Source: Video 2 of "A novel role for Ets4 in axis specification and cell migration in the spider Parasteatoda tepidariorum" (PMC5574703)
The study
The authors search for genes acting in early axis formation in the spider, then remove or add the activity of one candidate, Pt-Ets4, and examine development and cell behaviour. The early embryo forms a germ-disc, the embryonic pole of the egg.

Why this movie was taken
To follow the outlines of cells given extra Ets4. Capped mRNA was injected into single cells of late stage 1 embryos, giving small labelled clones. Four live embryos are shown in a 2 x 2 layout: A, control clone with lynGFP alone; B, C and D, clones with lynGFP plus an EGFP-Ets4 fusion. Green is GFP: lynGFP marks cell membranes, and the fusion protein also carries a green tag. Greyscale appears to be transmitted light. Clones differ in shape and position between embryos. The printed clock runs from 0 to 890 min, with about 90 distinct frames, so roughly 10 min apart. Room temperature; no scale bar visible.

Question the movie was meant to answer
Does ectopic Ets4 change the shape, position or behaviour of clone cells compared with the control, and does this depend on the form of the clone?

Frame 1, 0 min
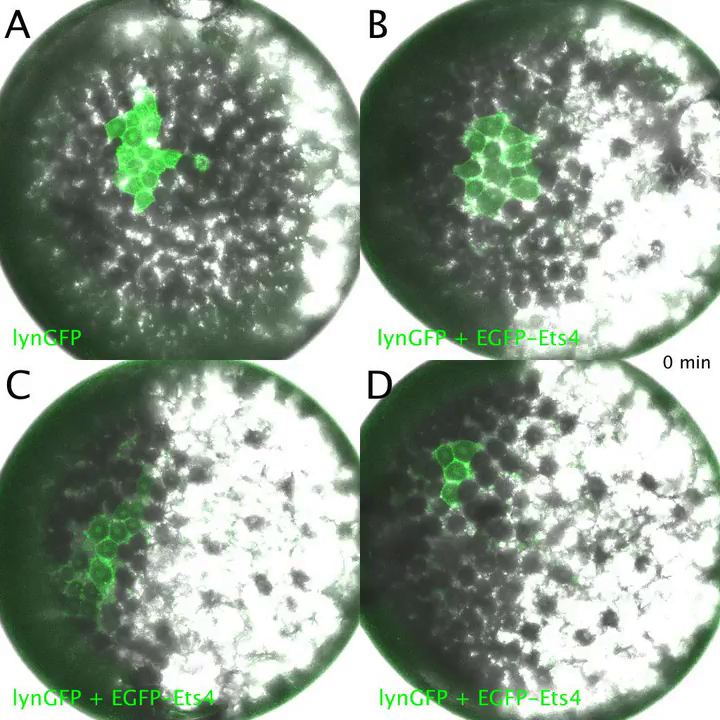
The early spider embryo is a single, continuous layer of cells around a large yolk mass. In *Parasteatoda*, blastoderm cells on one side normally shrink and push out yolk to condense into the germ-disc, while the others become large, flat and yolk-filled (PMC4982120). A small group at the disc centre then forms the cumulus, which lies beneath the epithelium and migrates toward the rim, where its signalling breaks the disc's radial symmetry. The experiment asks whether extra Ets4, a transcription factor, changes how ordinary cells adhere, hold their shape or keep their place in this sheet.

All four embryos are probably forming their germ-discs: dark cell bodies crowd one region, while widely spaced ones, probably the centres of yolk-filled cells, lie across the bright side, most obviously in C and D. The control clone is largely coherent, with ragged edges and one small labelled cell apart from the rest, so some separation occurs without added Ets4. B carries a compact patch, C a straggling, unevenly labelled band, and D a short chain of four strongly labelled cells with weakly labelled neighbours on the disc-centre side. lynGFP outlines polygonal cells still touching across the bright yolky gaps between their dark bodies, so no Ets4 effect is evident yet. Rounded central signal in C's cells could be nuclear EGFP-Ets4, but the control also has internal signal, so it is not conclusive.

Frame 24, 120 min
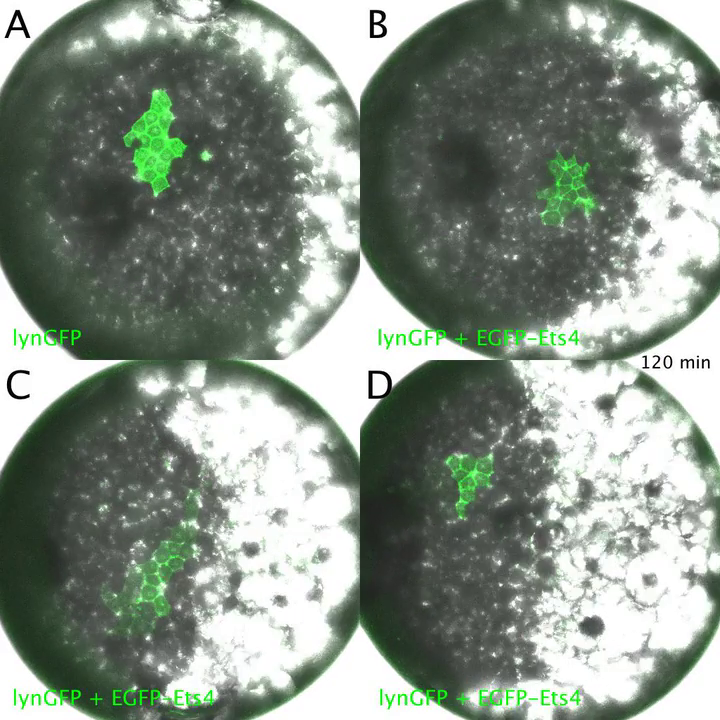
The germ-discs are condensing in all four embryos. Cells shrink in outline and their dark bodies close up, probably by squeezing out the bright yolk between them as described for this species (PMC4982120), while the yolk-rich side keeps its wide spacing. A dense, dark patch comes into view beside the clone in A and B as the disc shifts away from the edge of the view. It is probably the primary thickening at the disc centre, which gives rise to the cumulus.

The clones are carried along with this packing. The control patch loses about a quarter of its area but stays coherent, its cells are smaller, and its lone cell shrinks to a bright point. D's four strong cells roughly double in number, probably by division, and C's band now runs obliquely near the disc edge. B and D also carry weakly labelled cells, beside B's clone toward the rim and beside D's toward the disc centre.

B's clone contracts more than the control, to nearly half its starting area, and from about 80 min its border grows ragged and one edge brightens. That could be early apical constriction or weakened attachment caused by Ets4. However, the clone shifts with the expanding disc edge, and packing alone shrinks cells, so a specific effect is not established. No Ets4 clone has broken up.

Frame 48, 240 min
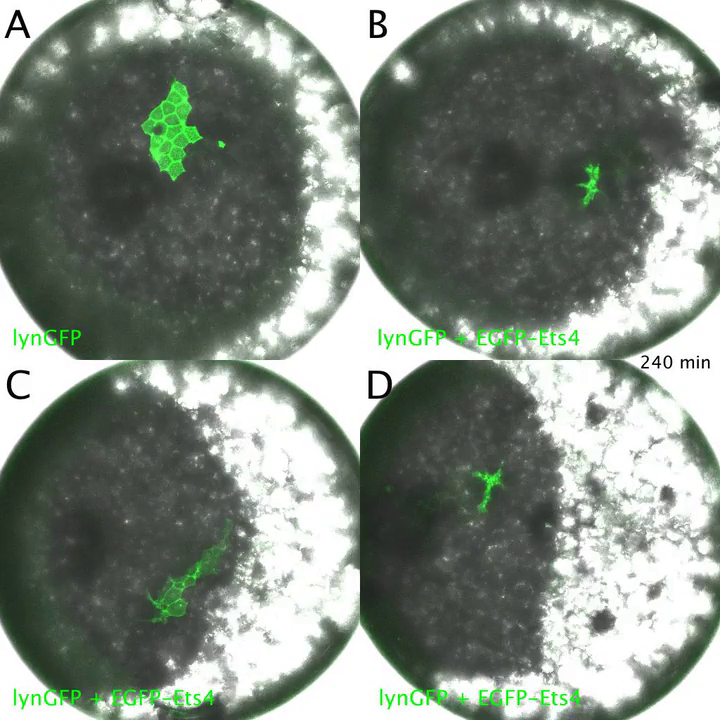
Cells given extra Ets4 are losing their surface area while the control clone holds its own, so general packing no longer explains the contraction seen earlier in B. By about 180 min, B's polygons have collapsed into a small, bright, spiky cluster with about a quarter of the clone's starting area. D follows more slowly: polygons are still visible at 180 min and it reaches a similar collapse only by about 240 min. C narrows more gradually: spikes form at its inner end, but several open polygons remain. The control loses less than a tenth of its area, and its cells stay broad and polygonal in an equally dense disc.

Apical constriction is the likely process, with actomyosin drawing in each cell's outer face and crowding lynGFP membrane into a smaller area. The concave, spiky outlines suggest cells pulling on remaining attachments; sorting by adhesion alone would tend to round the clone. No hole opens in the disc, so neighbours presumably close in. The cells may be starting to leave the epithelium: a dark shade, separate from the central thickening, now surrounds B's clone and a fainter one C's, as piled-up cells would produce. This surface view cannot show depth, though, and dying or extruding cells could also shrink. C's weaker response might reflect a lower dose, given its dimmer label, or its position near the rim.

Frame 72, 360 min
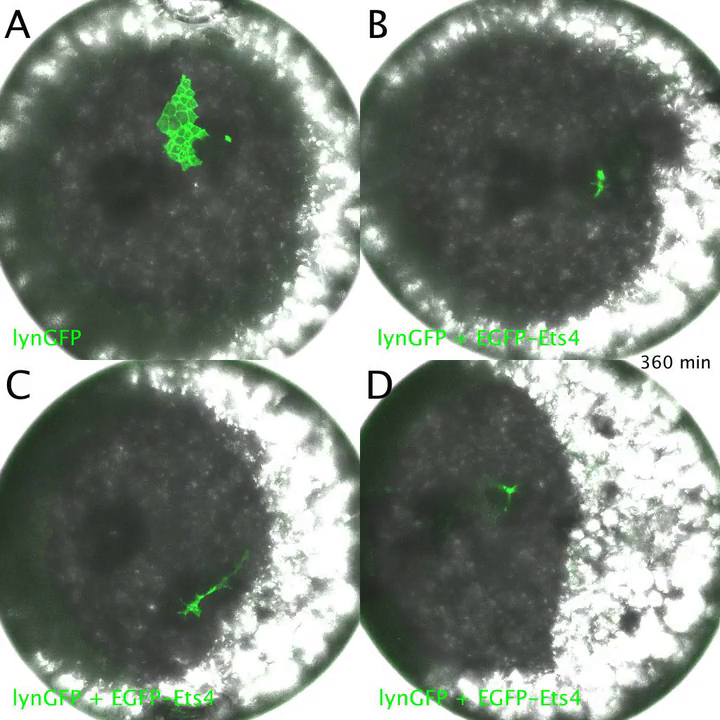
Every Ets4 clone is now losing its place at the surface. C's cells, which kept open polygons at 240 min, have closed down: the middle of the band pinches first, then the broad inner polygons collapse, mostly by about 330 min, leaving a spiky knot joined to a thin strand toward the disc rim. C's response was therefore mainly delayed rather than weak. B and D, already constricted, shrink further to a few bright points and a small three-armed star.

The control clone stays broad and outlined cell by cell, though its area dips by nearly a fifth. Its half nearest the disc centre passes through a blurred, ragged stage from about 280 min and emerges as many small polygons, while cells on its other flank remain large, which fits a wave of division crossing the clone. A round unlabelled gap enclosed by control cells fills with labelled membrane by about 330 min, so the control cells keep or regain surface where the Ets4 cells give it up.

Shrinking outer faces with thin remaining connections fit cells constricting apically and beginning to delaminate. Faint signal beside D's star lies where weakly labelled neighbours were already visible, so it cannot be read as sinking cell bodies. The continuous strands and absence of scattered fragments give no sign of cell death, but do not exclude it.

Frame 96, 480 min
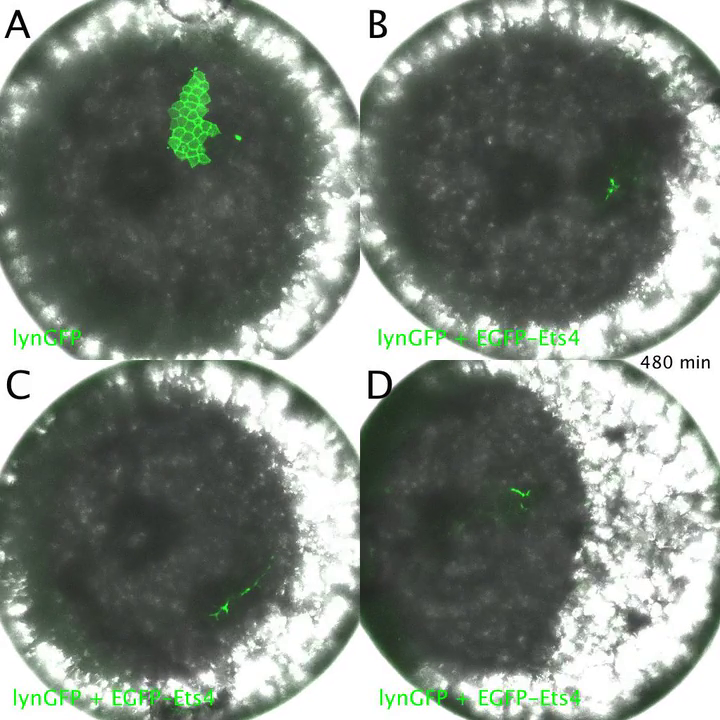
The Ets4 cells are giving up most of their remaining outer surface, slowly and without scattering. C's spiky knot thins into a few fine branches and its rimward strand becomes beaded by about 440 min, as expected when a row of cells keeps only tiny apical contacts. B shrinks to a short, branched line, and D's star loses one arm as a separate fragment.

The cell bodies have probably moved underneath. The shadow around C's knot deepens while faint, blurred signal rises around the thinning strand, where little was seen at 300 min. B's clone sits in a shaded patch separate from the central thickening, with slight blurred signal on its inner side. Stacked cells would block light this way and put their membranes out of focus, resembling the thickening that produces the cumulus. The broader haze beside B's and D's remnants belongs at least partly to weakly labelled neighbours seen from the start, and B's shade runs into a dark body at the rim, so neither is decisive. Depth is still unresolved, and loss of label could add to the dimming.

The control clone stays in the sheet: its last large cells give way to smaller, more even polygons by about 430 min, probably through division, and its area recovers. Its lone cell remains a tiny point, so a small apical face alone is not diagnostic of Ets4.

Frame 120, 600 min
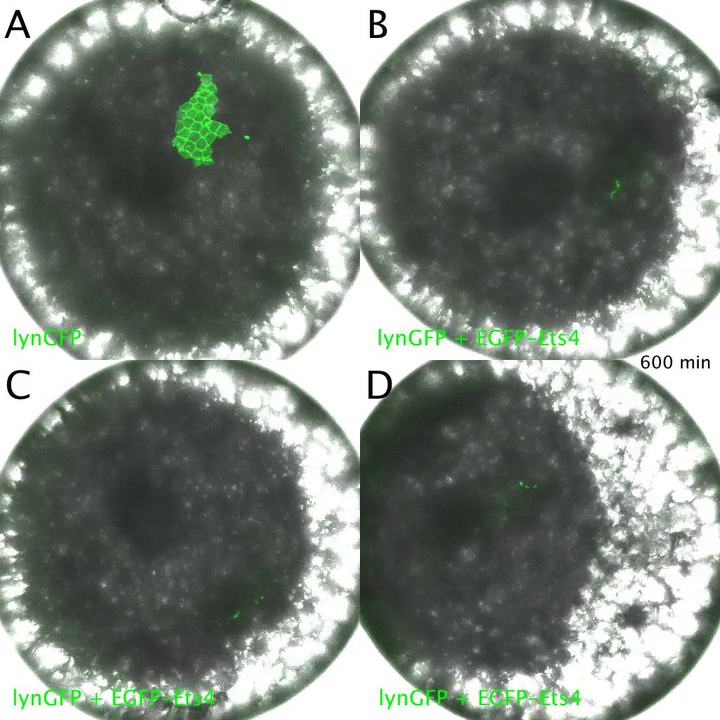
The Ets4 cells are losing their last contacts with the surface. D's remaining line breaks into three points by about 560 min, C's beaded strand dims and separates into isolated spots over the same period, and B's remnant thins more slowly to a short line. The points stay roughly where the strands lay, as expected if individual apical tips pinch shut and detach one by one rather than the clone scattering.

Blurred signal persists around C's spots, higher than before its outlines closed. It is probably lynGFP in cell bodies now beneath the epithelium, out of focus, which favours delamination over death, although depth remains unresolved. D's haze is weaker evidence, since weakly labelled cells lay there from the start and it is slowly fading. The control clone keeps its bright polygonal outlines, so general bleaching or label decay cannot explain the loss.

The disc's own central cells are completing a similar step. The thickening had been a dark ring around a pale centre, probably the pore or transient blastopore through which cumulus cells are known to internalise (PMC7128006); the pale centre disappears in B and C between about 530 and 590 min. C's thickening then begins to shift toward the rim away from its clone, the first sign of cumulus migration. B's becomes broader and more rounded but stays in place, and the shaded patch at its clone remains separate.

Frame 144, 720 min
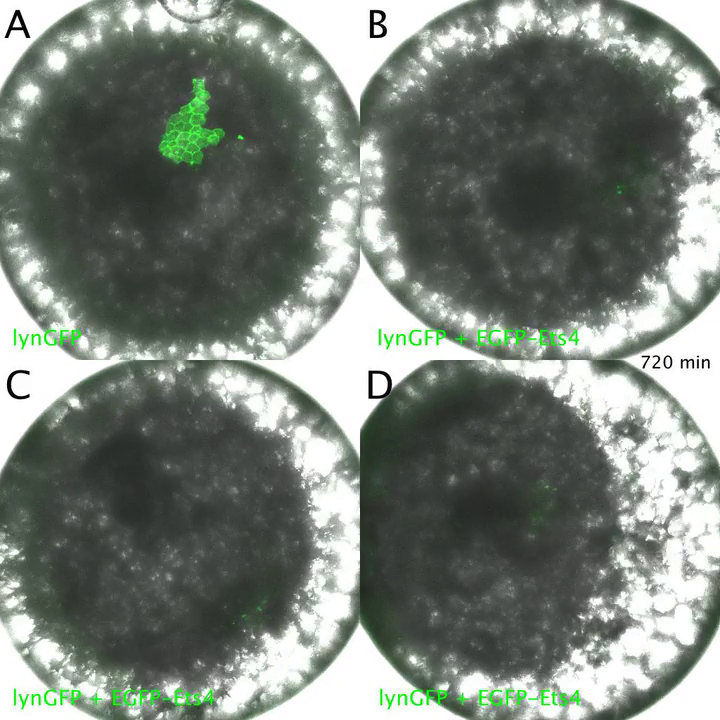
The Ets4 cells have almost no outer surface left, and only faint blurred signal hints at where they have gone. B's short line shrinks to about two points amid faint haze, D's bright tips dim, and C keeps a few spots near the rim, still surrounded by haze over its shaded patch. In D the haze, earlier spread toward the disc centre, fades and narrows to a mottled patch beside the cumulus by 700-720 min. Because weakly labelled cells occupied these areas in B and D from the beginning, only the haze around C's spots and on the inner side of B's remnant is useful evidence for internalised clone cells. Its persistence favours delamination over death, though dying cells could also retain label.

The control clone stays cohesive and bright. Its outlines look rounder and more signal fills the cell interiors, perhaps because the cells are becoming domed or taller, or because focus has shifted.

C's cumulus is now migrating: its dark mass has elongated and moved from one fifth to two fifths of the disc radius from the centre, toward the rim opposite the clone. B's stays roughly in place. D's shifts along with its clone and disc edge, and the control's has become blotchy and only slightly displaced, so migration is not shown in those three.

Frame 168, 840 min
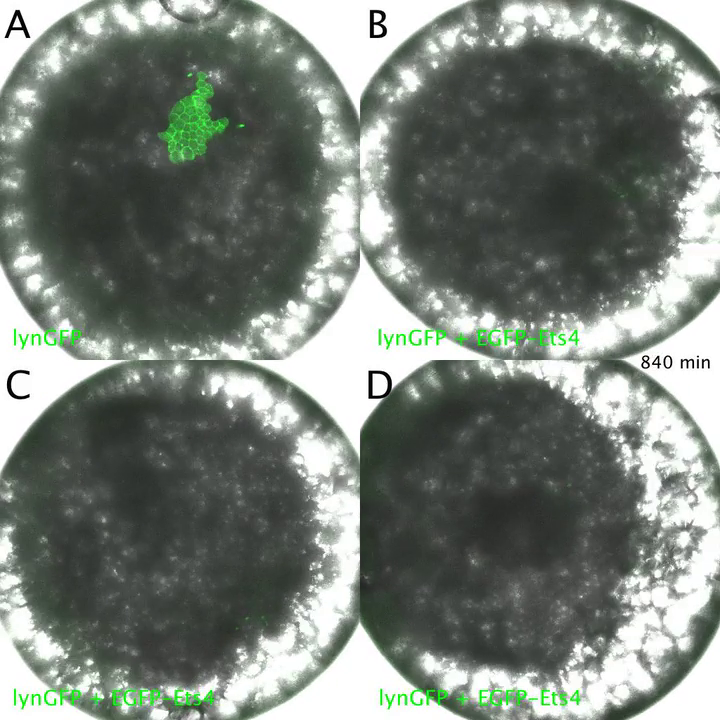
The Ets4 cells have now lost almost all detectable hold on the surface. B's remnant falls from two points to one, which still marks the spot at 780 min and is only a dim speck by 840 min. D's mottled patch fades to a few specks as the broadening cumulus shade spreads toward it, and C keeps a dim, broken arc of dots near the rim. The cells have probably sunk deeper or spread beneath the sheet, but label loss or death would look similar here.

The control clone remains bright and cohesive, with sharper, smaller polygons, probably reflecting further division or a focus change. A bright point that had sat against its narrow end since about 360 min now stands clear of it, so an occasional control cell may also detach or lose apical area.

The discs remain closed and keep developing. The cumulus is moving in more than one embryo: C's front reaches the rim opposite the clone as the rest trails behind in a second dark patch, B's shifts toward the clone's side of the disc, mostly after 780 min, and the control's spreads away from its clone from about 800 min. D's broadens and shifts modestly toward the former clone site. With directions differing between embryos, an influence of Ets4 cells on cumulus migration is neither shown nor needed.

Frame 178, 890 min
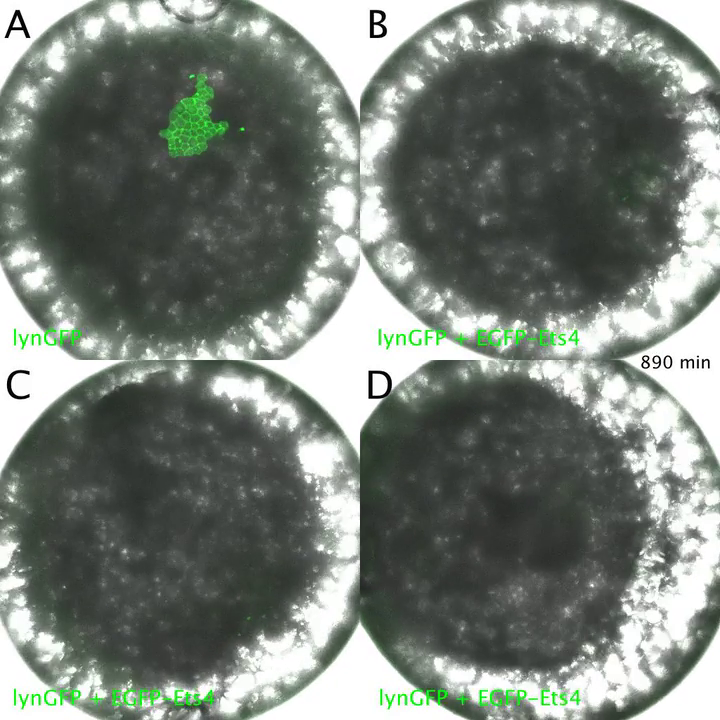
The cumulus is moving toward the rim while the Ets4 cells stay nearly out of sight. The control's dark mass shifts to about half a disc radius from the centre, away from its clone. B's moves obliquely toward the rim, passing beside the clone's site rather than into it. C's front already lies at the rim opposite its clone, and D's loses its compact outline and moves modestly toward the yolk-side rim. All fit cells migrating beneath an intact epithelium, although the shading is too diffuse to follow single cells. The control shows that this happens without ectopic Ets4.

B's clone site briefly shows a small star of label around 850 min and then a faint point, without regaining polygons; the haze on its rimward side is the weakly labelled patch seen since the first hours. C is down to about one clear dot, and D to faint haze near the thickening. Some cells could still have died.

The control clone keeps its tight polygonal outlines. Patch, band and chain all lost their surface area, so clone form seems to affect timing more than outcome, though dose and position also differ. Ets4 probably drives apical constriction and delamination. Normal cumulus cells may not depend on it for this step: in Video 1 of the same study the central thickening still forms after *Ets4* RNAi, and its cells then disperse.

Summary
The spider germ-disc forms as blastoderm cells condense into a dense sheet over yolk, and its centre thickens as the cumulus assembles. From 0 to 120 min the cells pack together in all four embryos, and every clone still holds labelled surface cells. The control clone then stays a cohesive sheet of polygons to 890 min; a wave of probable division at about 280-430 min makes its cells smaller and more numerous while its area changes little.

Cells given Ets4 lose their outer surface instead. B collapses to a spiky cluster by about 180 min, D by about 240 min and C mostly by about 330 min. By 480 min they are thin lines, by 720 min points and haze, and by 890 min almost nothing. Probably actomyosin constricts their apical faces and the cells delaminate beneath neighbours that close over them. The pale centre of the thickening closes by about 590 min in B and C. The cumulus then moves toward the rim, from about 560-600 min in C, after 780 min in B and after about 800 min in the control.

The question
Partly answered. Ectopic Ets4 clearly goes with a change in shape and behaviour: by 240 min B and D keep about 15-30% of their peak surface area while the control has lost under a tenth since 120 min, and by 480 min all three Ets4 clones are thin lines. The control at 720 and 890 min argues against packing, bleaching or label decay as the general cause. Position probably changes too, from surface to interior: blurred signal rises around C's clone as its outlines close. Much of the haze in B and D, however, comes from weakly labelled cells present from the start, so depth is not resolved and death is not excluded here. Video 3 of the same study makes death unlikely as the general outcome, since nuclei of an Ets4 clone persist and later disperse as separate cells. Patch, band and chain end alike, with the band later, so form is not decisive here. Form, dose and location vary together, and there is only one control clone.

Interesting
1. Shaded patches surround B's and C's clones, apart from the central thickening, by about 240 min. Ets4 cells may form an extra cumulus-like cluster. Low confidence, since shading only suggests stacked cells and B's merges with a dark body at the rim. Test with optical sections and staining for cumulus genes such as *decapentaplegic* or *fascin*.

2. No hole opens as the Ets4 cells leave. Neighbours probably spread or rearrange to keep the sheet sealed. Fairly confident of the closure, but not of how it happens. Label all membranes and track neighbours, and inhibit myosin to test whether constriction drives the exit.

3. The control's separate cell, already small at 0 min, is a bright point by 240 min and remains one at 890 min; another point sits at the clone's narrow end from about 360 min and separates from it after about 780 min. Ordinary cells may sometimes constrict or be extruded, or these may be dead remnants. Confident of the points, unsure of their cause. Count such events in many control clones, with a live death reporter and depth imaging.

